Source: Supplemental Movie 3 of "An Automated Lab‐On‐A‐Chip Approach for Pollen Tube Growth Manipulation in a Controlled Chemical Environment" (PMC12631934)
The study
The authors grow single lily (Lilium longiflorum) pollen tubes in a microfluidic chip whose main channel (400 µm wide, 35 µm high) carries parallel laminar streams of growth medium differing in calcium concentration. Changing the relative flow rates moves the interfaces between streams sideways.

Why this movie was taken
It is one of the manually controlled fluorescence experiments, in which an operator adjusts the syringe pump to bring a stream interface to the tip of the growing tube, with total flow held constant (6-10 µL/min in the manual experiments). The middle stream has 130 µM calcium (optimal medium); the two side streams have 10 mM. The tube is stained with CaGreen (Calcium Green-1 AM, intracellular calcium), used here to detect the tube; Fluo-3, which detects free calcium in the medium, makes the side streams visible against the middle stream. Single greyscale panel after a title card. Playback is sped up 90 times; frames in the study were recorded every 3-5 s. No clock is visible in the frames supplied. Scale bar 100 µm.

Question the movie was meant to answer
How does a growing pollen tube behave when its tip is placed at an interface between media of different calcium concentration?

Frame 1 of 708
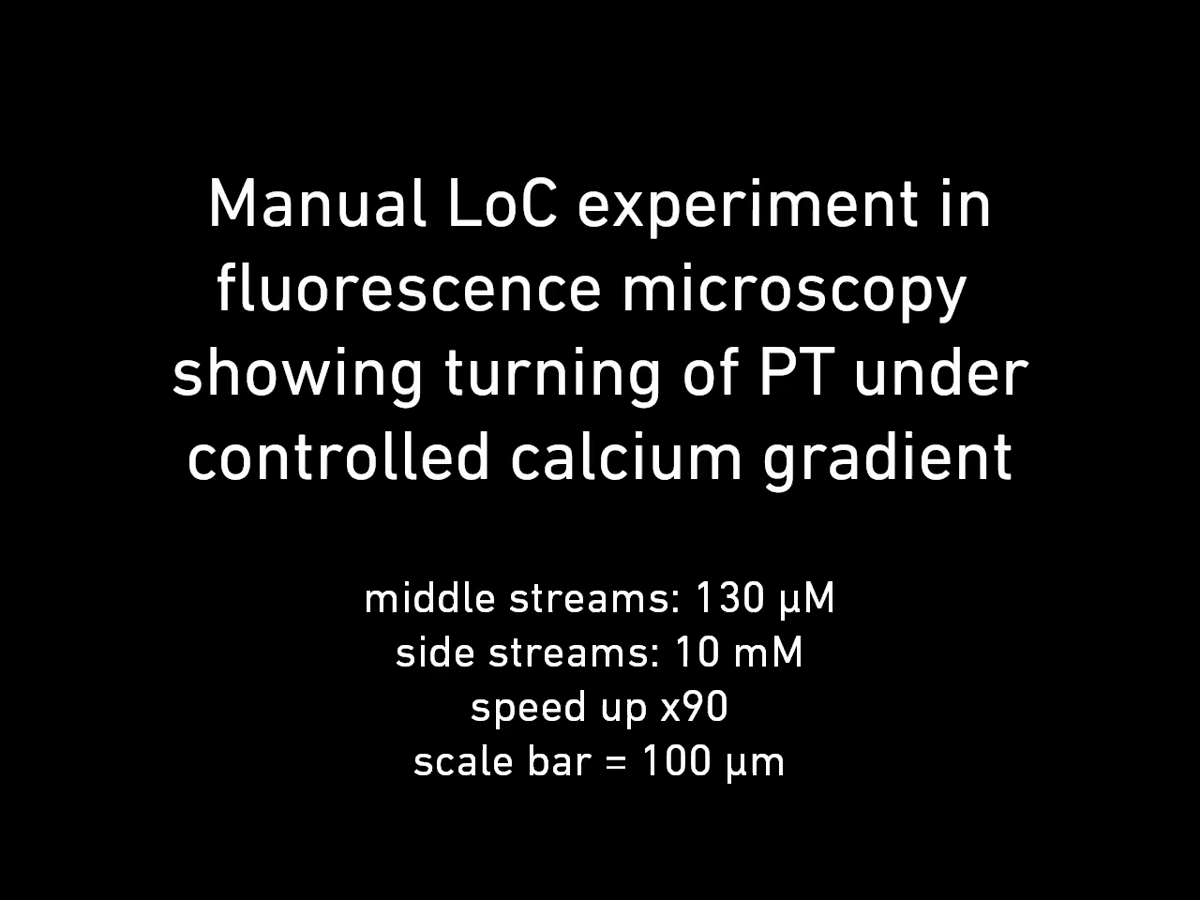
A lily pollen tube is a single cell that elongates only at its dome-shaped tip, where vesicles carried along actin filaments fuse with the plasma membrane and deliver soft pectin wall. Turgor pushes this pliant apex forward, while the flanks stiffen as pectin is de-esterified and cross-linked by calcium. In lily tubes studied elsewhere, calcium entering at the apex maintains a steep, oscillating cytosolic gradient that helps regulate actin and secretion, and the tube turns when the site of secretion shifts to one side of the dome.

External calcium therefore has two possible routes of action: it can feed the influx, and it can stiffen the wall directly. Here the tip will meet a boundary between 130 µM, optimal for growth, and 10 mM, roughly 77 times higher, so the two sides of one apex could experience different calcium. The experiment asks whether the tube crosses, stalls or reorients. Flow also exerts drag, so bending of the existing shank must be distinguished from a new growth direction at the tip.

The cell's state cannot be judged yet: this frame is a title card, which announces turning under a calcium gradient but shows neither tube nor streams.

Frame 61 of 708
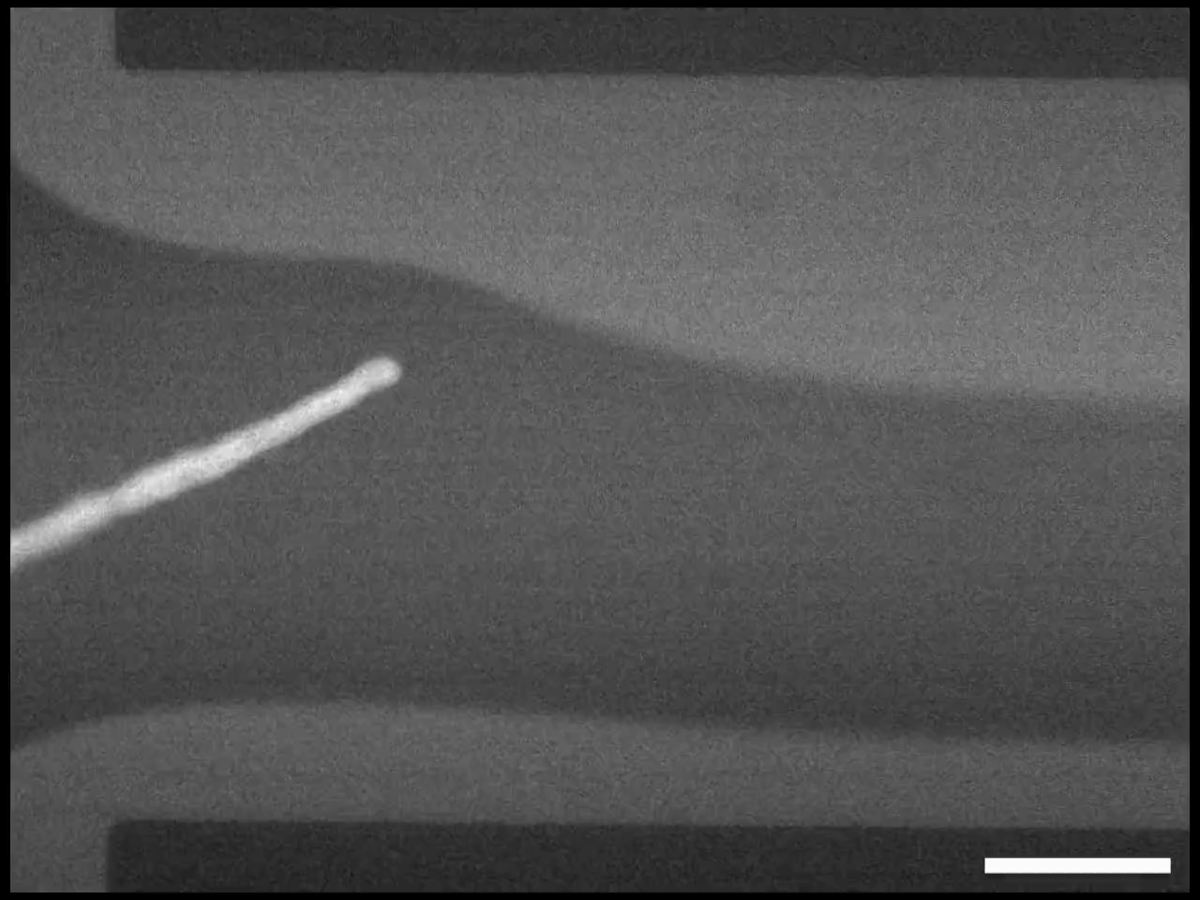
The pollen tube begins with its whole visible apex in the 130 µM stream, so both sides of the dome should receive similar, growth-permissive calcium. Its straight shank records earlier growth along a steady oblique axis toward one side stream. If elongation continues on that heading, the tip will approach the 10 mM medium, whose Fluo-3 signal begins roughly 50 µm away. Growth itself cannot be judged from this first view of the cell.

The tube is about 15 µm wide in a 35 µm-high channel, so it probably obstructs and diverts flow. This may explain why the nearby interface is displaced alongside the shank and shifts back across the channel beyond the tip: the cell helps shape the chemical field it will encounter.

Calcium Green-1 labels the shank and the dome without an obvious tip maximum. This does not rule out an apical gradient, because an intensity-only dye signal also depends on cell thickness and dye loading.

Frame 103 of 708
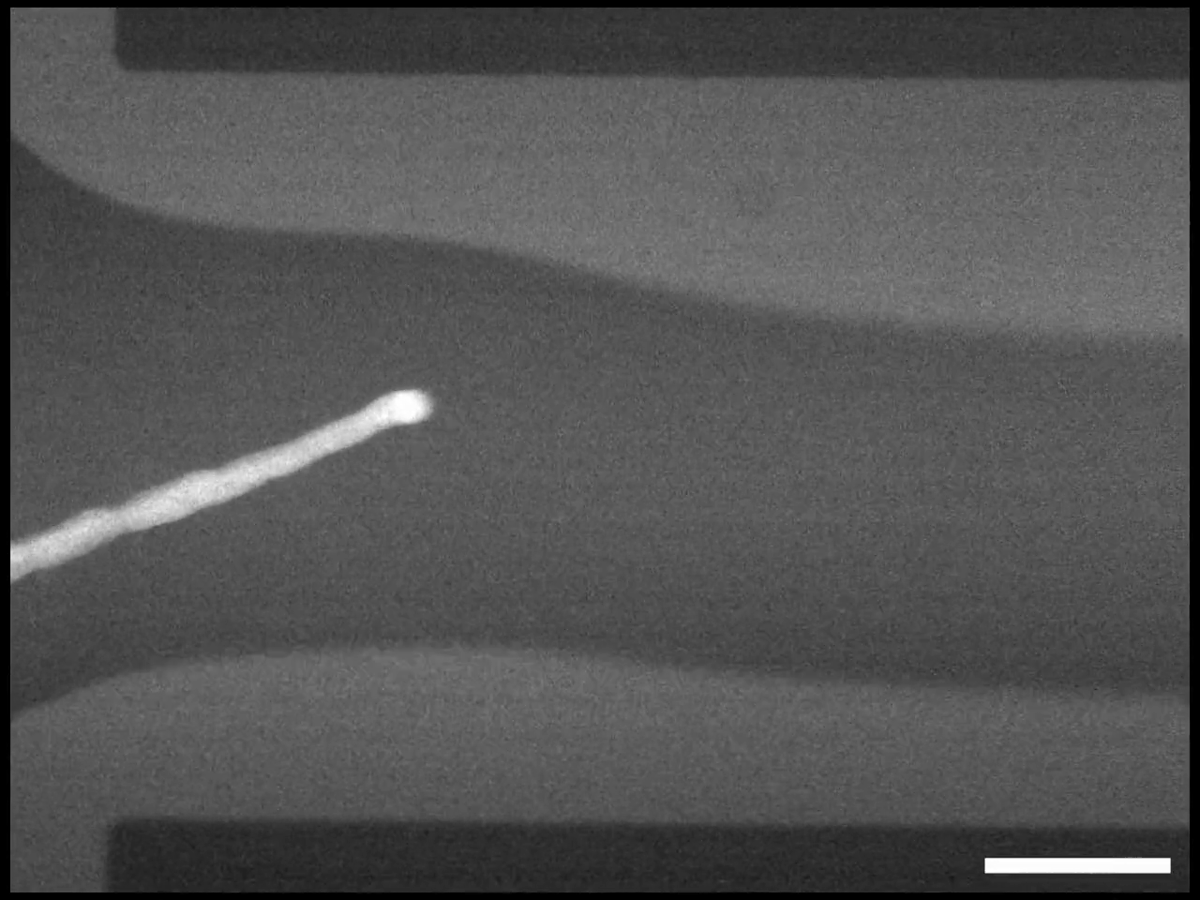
The pollen tube is elongating slowly and is displaced from its original course. Early in the interval the whole stained shank swings away from the nearer 10 mM stream. A mature wall cannot regrow sideways, so this is passive deflection, probably by flow, not tropism. Measured along the shank, the cell adds only about 10-12 µm, and once the swing has slowed the rate is roughly 3-5 µm/min if frames are 3-5 s apart.

As the swing fades, the apex widens from about 13 to 18 µm and advances almost along the channel, making a small angle with the shank. This suggests new wall is being inserted off the old axis, over a broader area, which would also slow forward progress, though drag on the soft apex could contribute.

Calcium Green-1 brightens at the dome, consistent with higher apical calcium, but thicker cytoplasm or better focus would also raise the signal. Both 10 mM streams remain well clear. Their boundaries drift the same way through most of the interval, the nearer one receding by about 20-25 µm downstream, and at the very end the opposite stream steps closer. The changes in the cell therefore precede visible high-calcium contact, and the approach I anticipated on the near side did not occur.

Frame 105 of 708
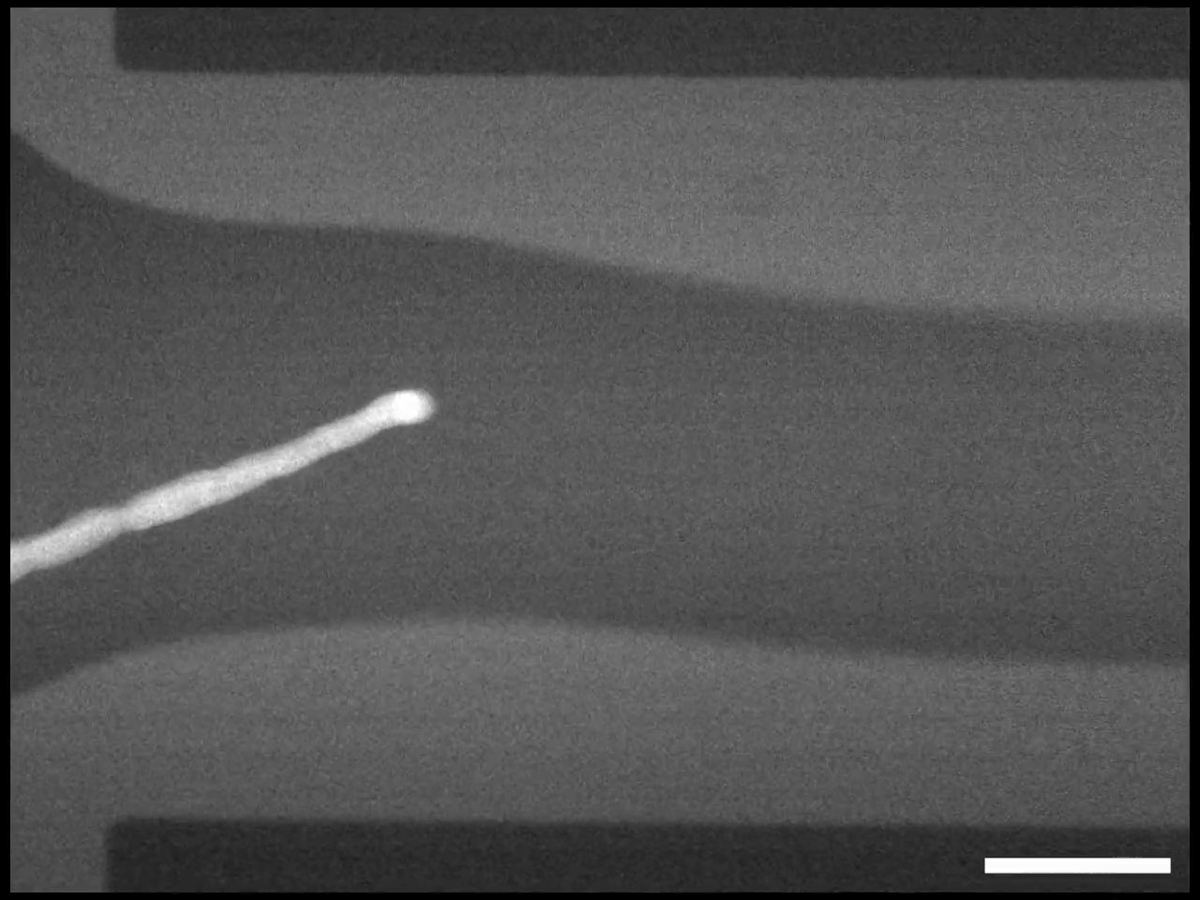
The pollen tube keeps its position and heading while the chemical field around it moves. Both 10 mM boundaries shift sideways in the same direction downstream of the apex, the nearer one by roughly 10 µm and the opposite one by roughly 15 µm. The stream on the opposite side also advances by about 15 µm beside the tip, whereas the nearer boundary recedes only slightly there. This is presumably the operator rebalancing the side inflows.

The whole dome still lies in growth-permissive 130 µM medium, with the advancing boundary about 100 µm from its flank. At these flow rates, calcium should diffuse only around 10 µm sideways while passing the cell, so the apex probably has not sensed the change. Its bright Calcium Green-1 signal persists without a clear new asymmetry.

The shank does not visibly swing this time, so moving an interface need not deflect it. Any tip advance is about 1 µm or less, too little over a few seconds to distinguish slow growth from a pause.

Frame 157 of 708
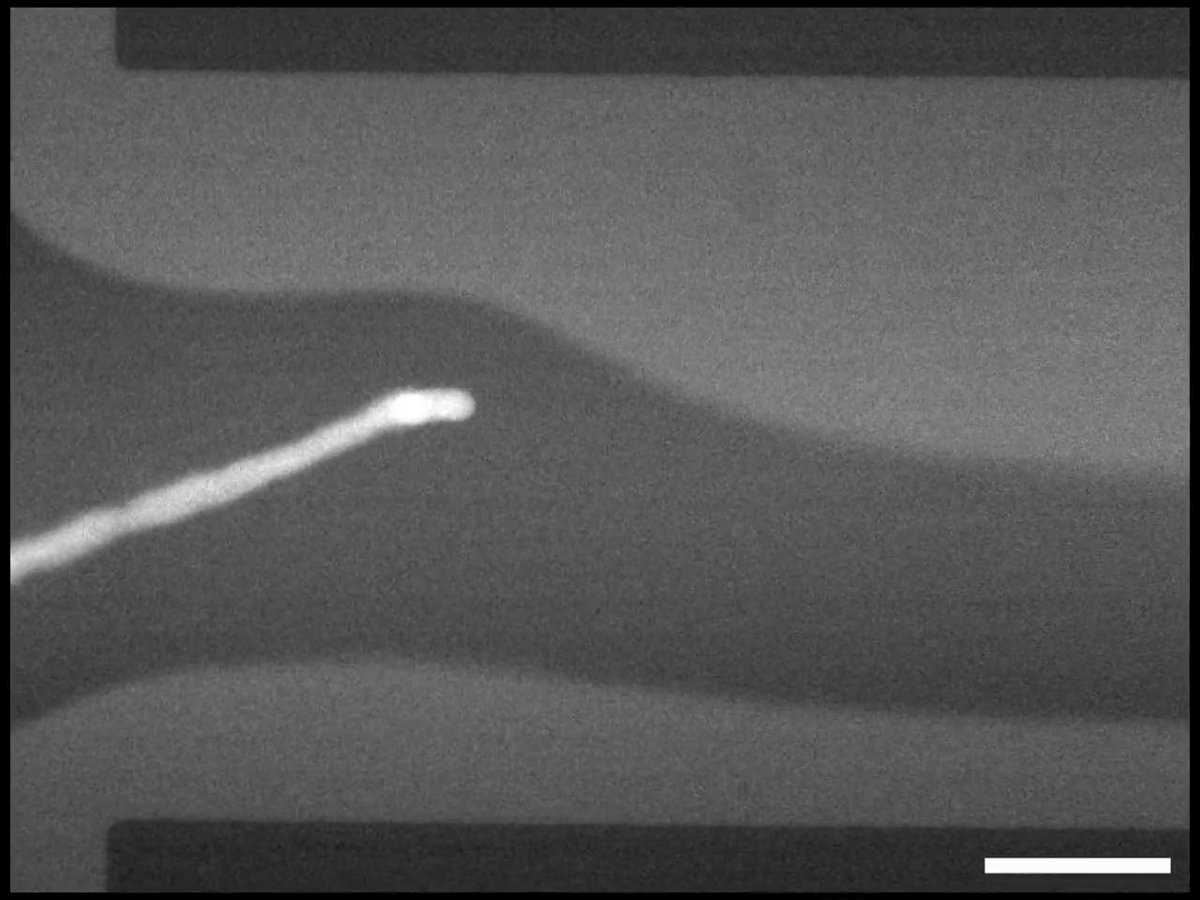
The pollen tube has sped up and now grows steadily by tip extension on a new axis. It adds about 22 µm, roughly 5-8.5 µm/min if frames are 3-5 s apart, about one and a half times its pace while the bulb was forming, and the older shank hardly moves. The bulb stays in place as a cylinder about 15 µm wide emerges from it, leaving a bend of roughly 20-25°. This supports off-axis wall insertion over passive bending of the shank, though drag may still have biased the soft apex. A return to a narrower growing dome probably lets the same supply of wall material push the tip forward faster.

The brightest Calcium Green-1 signal also stays at the bulb, while the new dome is dimmer. I now think that brightening reflected mainly thicker cytoplasm or dye accumulation there, not an apical calcium maximum.

The new heading follows the channel and began before the operator's main shift. The advancing 10 mM stream is now nearly 50 µm from the apical flank and bends across the tube's path about 130 µm ahead. The opposite stream recedes mostly in one step, and the middle stream narrows. The dome remains in growth-permissive medium, so this turn is probably not a response to contact with high calcium.

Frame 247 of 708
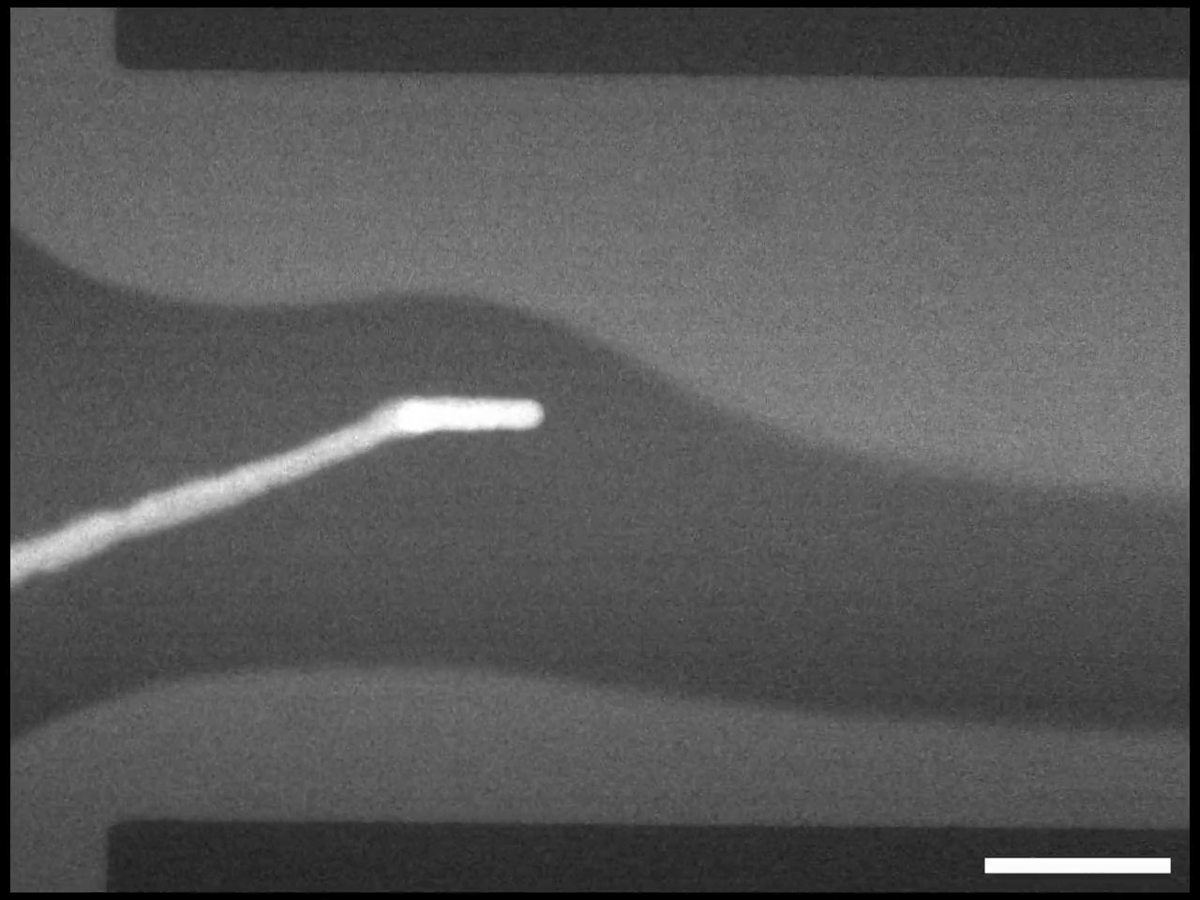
The pollen tube is elongating steadily and holding its new axis, which suggests stable secretion centred on the dome. The new segment lengthens by about 37 µm, or roughly 5-8 µm/min, so the rate is essentially unchanged since the bend formed. These widely spaced views would miss the growth oscillations of tens of seconds known in lily tubes. The bend persists as a relic of earlier reorientation, while a small sideways displacement of the bend and new segment is more likely passive.

Growth and a gradual interface shift bring the apex within about 40 µm of the oblique 10 mM boundary, which now crosses its path about 110 µm ahead. The boundary's bulge moves downstream with the tip, as if the lengthening cell diverts the flow. Without contact, continued straight growth is expected.

Calcium Green-1 signal now brightens along the whole new segment, so my bulb-only interpretation was too narrow. Thicker, dye-rich cytoplasm is probable, but higher calcium remains possible.

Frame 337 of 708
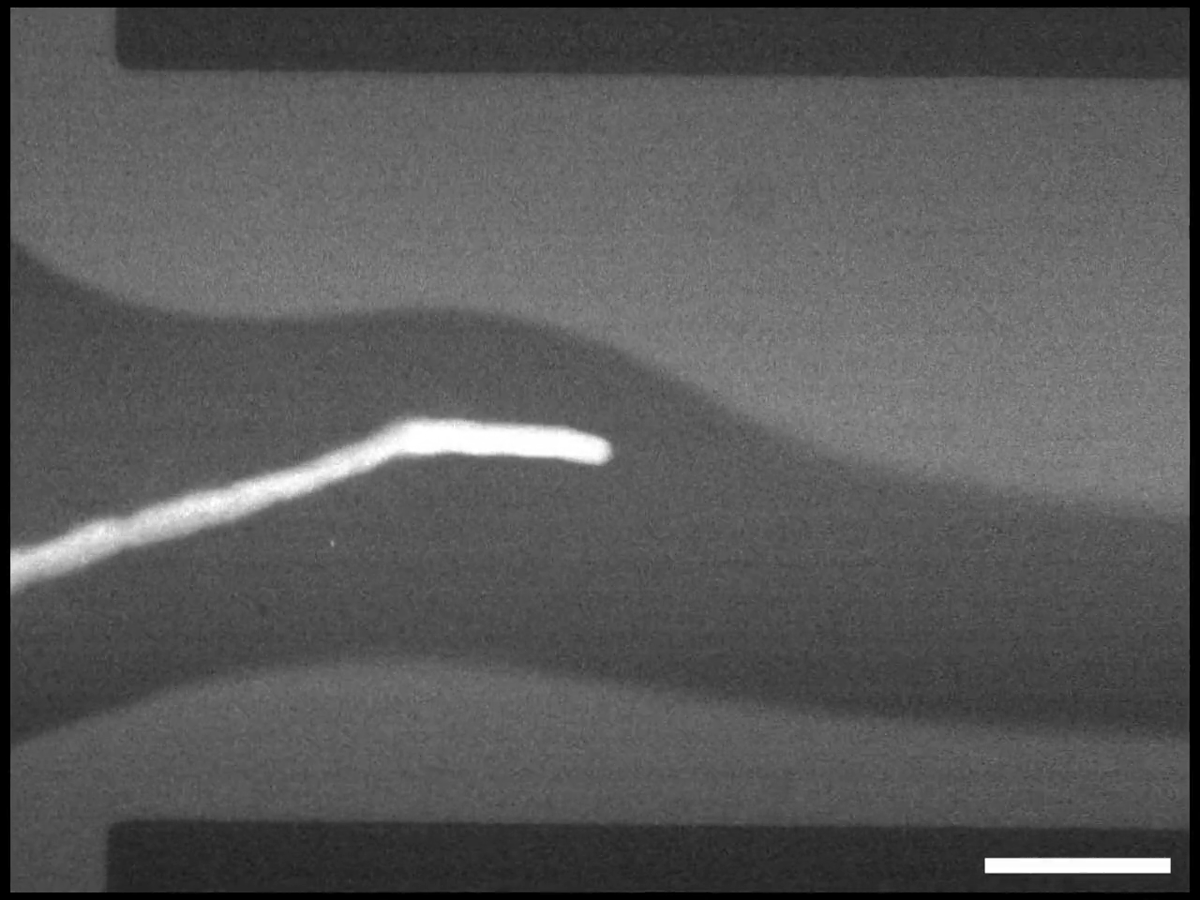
The pollen tube keeps elongating but steers away from the nearer 10 mM stream, so my expectation of continued straight growth was wrong. It adds about 34 µm, or roughly 4.5-7.5 µm/min, so this turn needs no clear slowdown. About halfway through, the dome bulges toward its far side and leaves a small kink behind it, and the newest wall then extends about 8-10° off the segment behind it. Secretion has probably become biased to the far flank.

The older shank swings the same way by about 11 µm near the bend, and most of this happens while the kink is forming. The whole new segment tilts a few degrees; this part is probably passive. The coincidence makes a shared push from the flow on both the shank and the soft apex more likely. The near interface shifts only about 5 µm.

The dome remains about 45 µm from the sharp Fluo-3 boundary, too far for appreciable calcium diffusion. The turn therefore probably precedes high-calcium contact. On this heading, the tip would no longer meet that boundary within view.

Calcium Green-1 also starts to brighten along the older shank at about the time of the swing, after holding steady. The medium's signal is unchanged, so this arises in the cell: calcium, dye content or focus could each have changed. The dome is too bright to reveal any asymmetry.

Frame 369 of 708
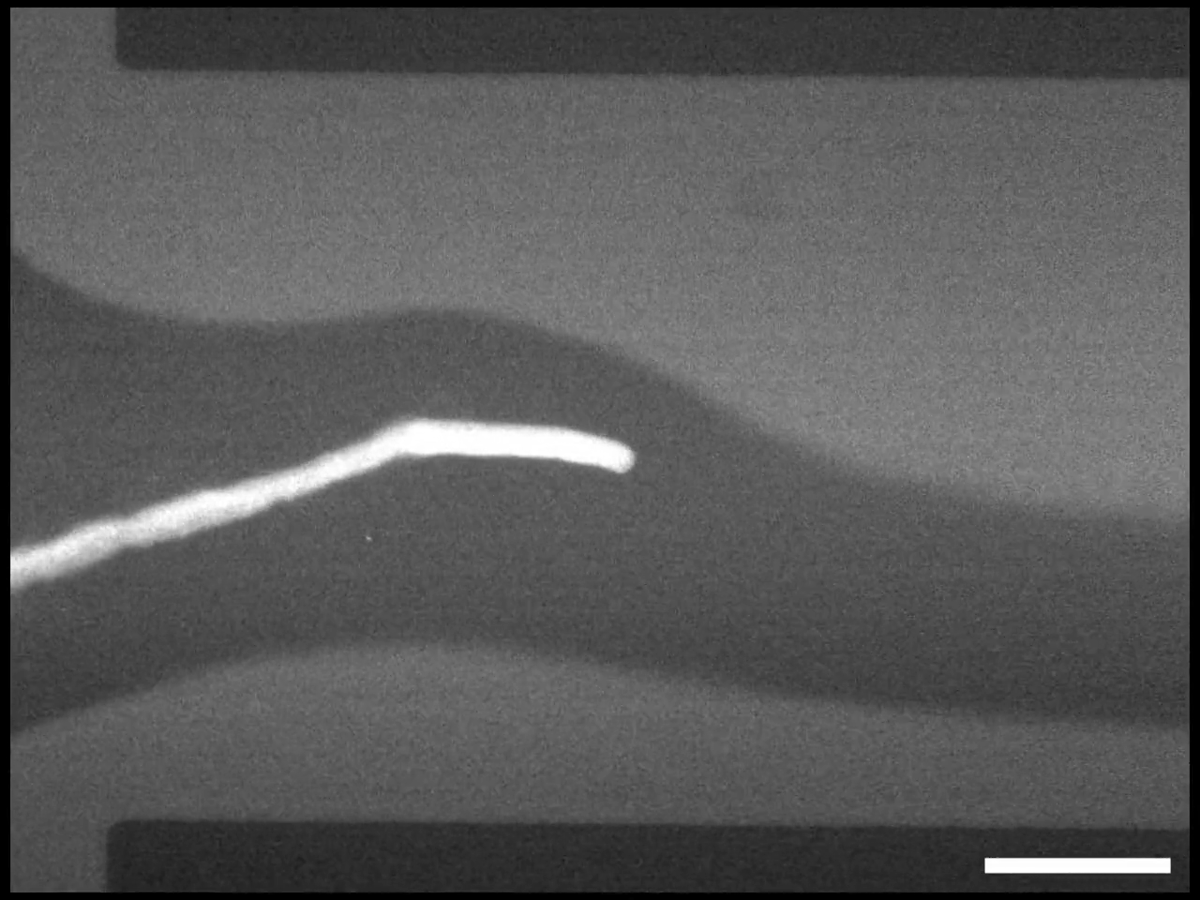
The pollen tube keeps extending from its tip and turns slightly further away from the nearer 10 mM stream. It adds about 12 µm, or roughly 4.5-8 µm/min if frames are 3-5 s apart, so the rate is maintained. The kink stays fixed in the wall as the portion beyond it lengthens, and the newest wall points about 4° further off than the wall just past the kink. The older shank stays still, so this small addition is growth rather than passive bending. Secretion has probably kept a slight bias to the far flank, although flow along the sloping interface could still be guiding the soft apex.

The older shank keeps brightening in Calcium Green-1 while the signal from the medium is steady, so a change in the cell or its focus continues, well away from high calcium.

Late in the interval both 10 mM streams edge inward by roughly 5 µm alongside the older tube, narrowing the optimal stream slightly, probably through a small change in inflow. The nearer boundary is still about 40 µm from the dome, which therefore remains in 130 µM medium. This continued growth does not yet test the tube's response to high calcium.

